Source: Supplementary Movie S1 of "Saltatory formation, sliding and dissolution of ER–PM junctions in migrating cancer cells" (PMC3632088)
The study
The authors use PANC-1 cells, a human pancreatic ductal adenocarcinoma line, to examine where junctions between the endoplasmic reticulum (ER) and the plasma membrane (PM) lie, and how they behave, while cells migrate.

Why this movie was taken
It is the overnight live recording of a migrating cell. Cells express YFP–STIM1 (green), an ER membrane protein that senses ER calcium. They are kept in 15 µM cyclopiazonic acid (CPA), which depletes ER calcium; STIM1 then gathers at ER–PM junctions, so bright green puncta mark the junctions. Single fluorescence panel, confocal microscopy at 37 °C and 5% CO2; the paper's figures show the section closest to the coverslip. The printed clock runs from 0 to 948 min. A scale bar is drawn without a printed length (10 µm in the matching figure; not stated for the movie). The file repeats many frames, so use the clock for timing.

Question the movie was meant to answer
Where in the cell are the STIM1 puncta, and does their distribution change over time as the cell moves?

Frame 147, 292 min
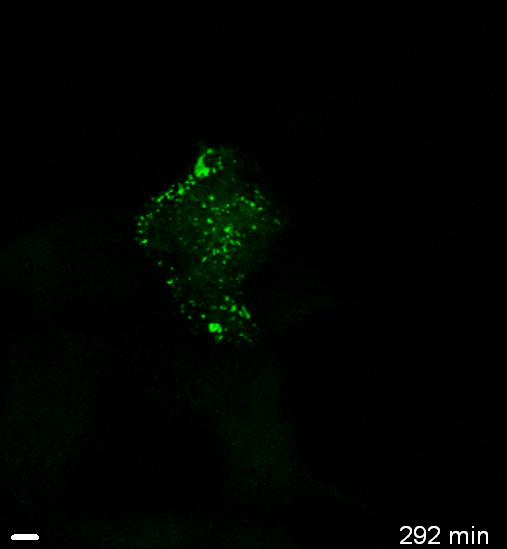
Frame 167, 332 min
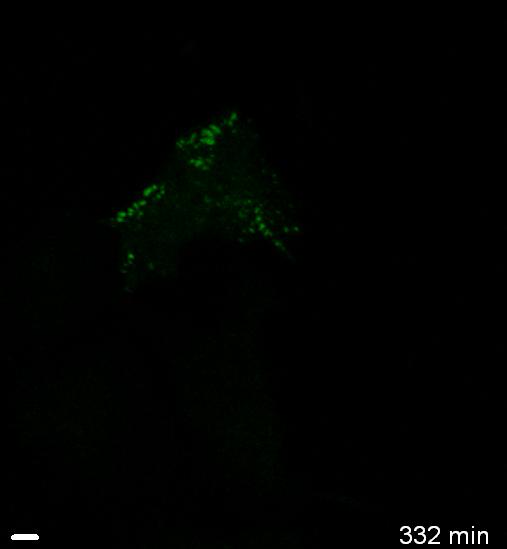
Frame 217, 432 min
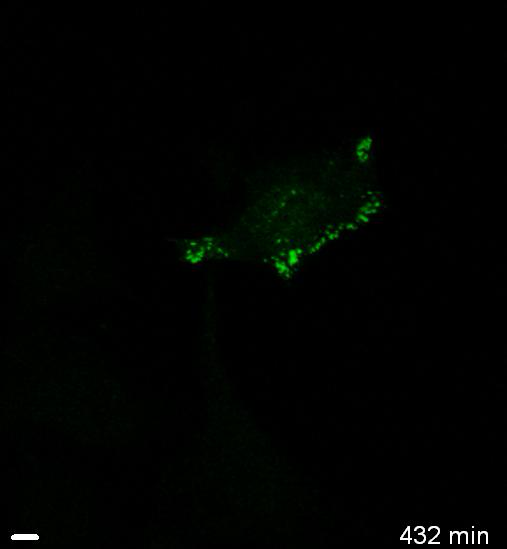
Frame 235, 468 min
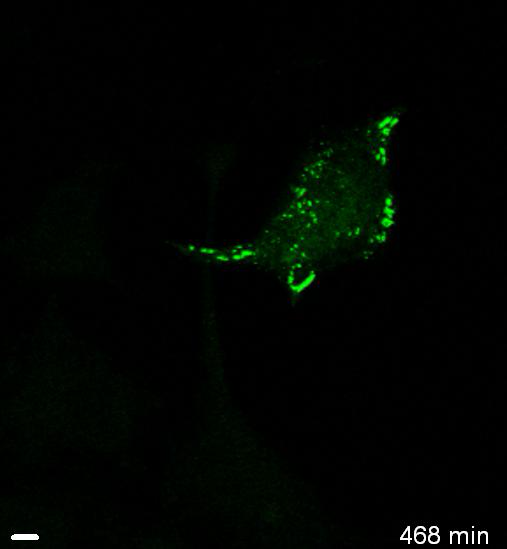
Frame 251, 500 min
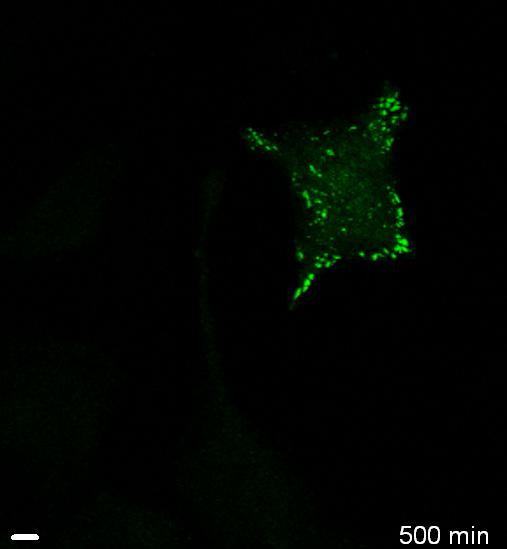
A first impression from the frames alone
STIM1 junctions repeatedly form closed rings, hooks or C-shapes just behind pointed corners. Seen in frames: clusters surround a dark centre at several corners and times. The 292 min ring collapses to a compact cluster by 296 min. The 456-472 min ring opens into a hook and later into streaks along a tail. At about 460 and 948 min, faint STIM1 signal continues beyond the ring toward the tip. Inference: recurrence at different corners argues against one passing vacuole. ER may line the border of an excluded zone, such as a podosome or invadopodium-like actin patch, a large adhesion, or a macropinocytic fold. Curved stacked ER after long SERCA block is another possibility. Nothing in the background predicts rings.

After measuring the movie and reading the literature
Calcium-sensor clusters sometimes line up in arcs
In one crawling cancer cell, bright spots marking contacts between an internal membrane network and the cell surface twice lined up at a narrowing corner into a hook or C a few micrometres wide for about 15-20 minutes, running mostly parallel to the cell edge, but such arcs were no more concentrated at corners than the spots themselves.

What cannot be tested comes first: this is one cell in one optical section with only STIM1 labelled, so no cause can be shown. Movie S2 is the same cell and time, rotated and enlarged, and gives no repeat.

Of four named rings, two are sustained loops, one is brief and one is not a ring. At the lower corner, separate junction beads join into a U with a smooth crescent at 458-478 min, then split into streaks. At 944-960 min beads become a C, widen and break up. The apex hook at 290-292 min collapses into a blob. At 650 min there is a packed clump. None has an unbroken rim in the strict test, although that test also misses the visible U.

Corners are not special. Of 150 arc hits, 7% lie at narrow tips, against 6% of 15,018 puncta. An interior ring appears at 270 min, and a ring at 900 min becomes an edge-parallel arc. Crowding alone makes many arcs: local shuffling gave 28 against 49 real, and 4 against 10 longer ones. The excess is modest, and 95 of 117 tracks were single samples. The centre of the U usually holds ordinary haze; it is distinctly dark only at 460-462 min. A persistent ER-free zone is not shown.

The simplest account is junctions aligning along the margin as a corner narrows. Bright segments lie within 30 degrees of the edge in 76% of pixels at the corner and 66% at the end, against 54% for bright edge signal generally and 33% at random. This is seen; guidance by actin or adhesions is inferred from the paper's other cells. Against it, the interior ring is barely edge-aligned (43%), and the U outlasts most arcs.

The nearest known result is STIM1 colocalised with podosome rosettes in Src-transformed fibroblasts; microglial podosomes also hold STIM1 nearby. No rosette is apparent in the paper's PANC-1 actin panels. E-Syt1-dependent STIM1 rings are 230 nm, far too small.

The paper never discusses rings, though Fig. 1B prints the interior one. Figs 2-5 and S1-S5 show no obvious loops of this size, including the few cells without CPA; that is weak evidence. What is left is a small variation: two short-lived open loops of known junctions in one cell.

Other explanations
A. STIM1 outlining a podosome rosette or invadopodium-like structure: about 10%. For: micrometre size, minutes lifetime, ventral section; STIM1 colocalises with rosettes in v-Src fibroblasts. Against: none apparent in the paper's PANC-1 actin panels; no consistently dark centre; edge-parallel segments. Actin untested here.
B. Border of one large adhesion at a traction corner: about 10%. For: puncta and IP3 receptors lie around adhesions in PANC-1. Against: adhesions in Fig. 4 are short bars, smaller than the loop; arcs not enriched at narrow tips.
C. Vacuole, macropinosome or fold: about 6%. For: dark gap at 460-462 min. Against: most centres filled with haze; shape goes beads, U, streaks.
D. Curved or stacked ER after long SERCA block: about 6%. For: smooth crescents; no rings of this size seen in the few no-CPA STIM1 panels. Against: crescents break into beads within minutes; those panels are single cells, so absence is weak. No EM.
E. Projection, compression or display effect: about 3% for the corner U and end C (many frames), but likely for the 650 min 'ring'. One optical section only.

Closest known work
Nearest: PMC5599537 (opened): STIM1 colocalised with donut-shaped podosome rosettes in v-Src fibroblasts. Same: STIM1 with micrometre-scale ventral rings. Differs: fixed, actin stained, other cells. Left as new: only the live assembly and break-up of two open STIM1 loops in one store-depleted PANC-1 cell.
PMC6408583 (opened): STIM1 rings of 230 nm needing E-Syt1 and calcium influx; punctate on depletion; at least ten times smaller.
PMC3551664 (opened): STIM1 in and around microglial podosomes. PMC3423073 (opened): large F-actin podosome rings in microglia. Neither shows live STIM1 in PANC-1.
PMC4785603 (opened): PANC-1, IP3 receptors surround adhesions, STIM1 puncta just behind; no STIM1 rings in passages read.
PMC10917420 (opened): ER-PM contacts anchored at adhesions before disassembly; foci in passages read.
PMC7159923 (abstract only): STIM1/Orai1 cluster near adhesions.
PMC3632088: source paper (opened).

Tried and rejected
Greyscale hole filling found 8 closed holes and none of the named events; it also missed the visible U, so it shows broken rims, not absent loops. A first coverage map was too permissive (962 hits in about 130 frames); replaced by contiguous arcs. First registration gave no output; the 90-degree test worked. E-Syt1 nanorings rejected on size. 'Pointed corners are special' rejected: no enrichment over puncta. 'ER-excluded centre' not supported beyond 460-462 and 470 min. Edge alignment does not explain the 270 min ring. The shuffle is imperfect: it breaks edge rows, and crowded spots can stay near their start.

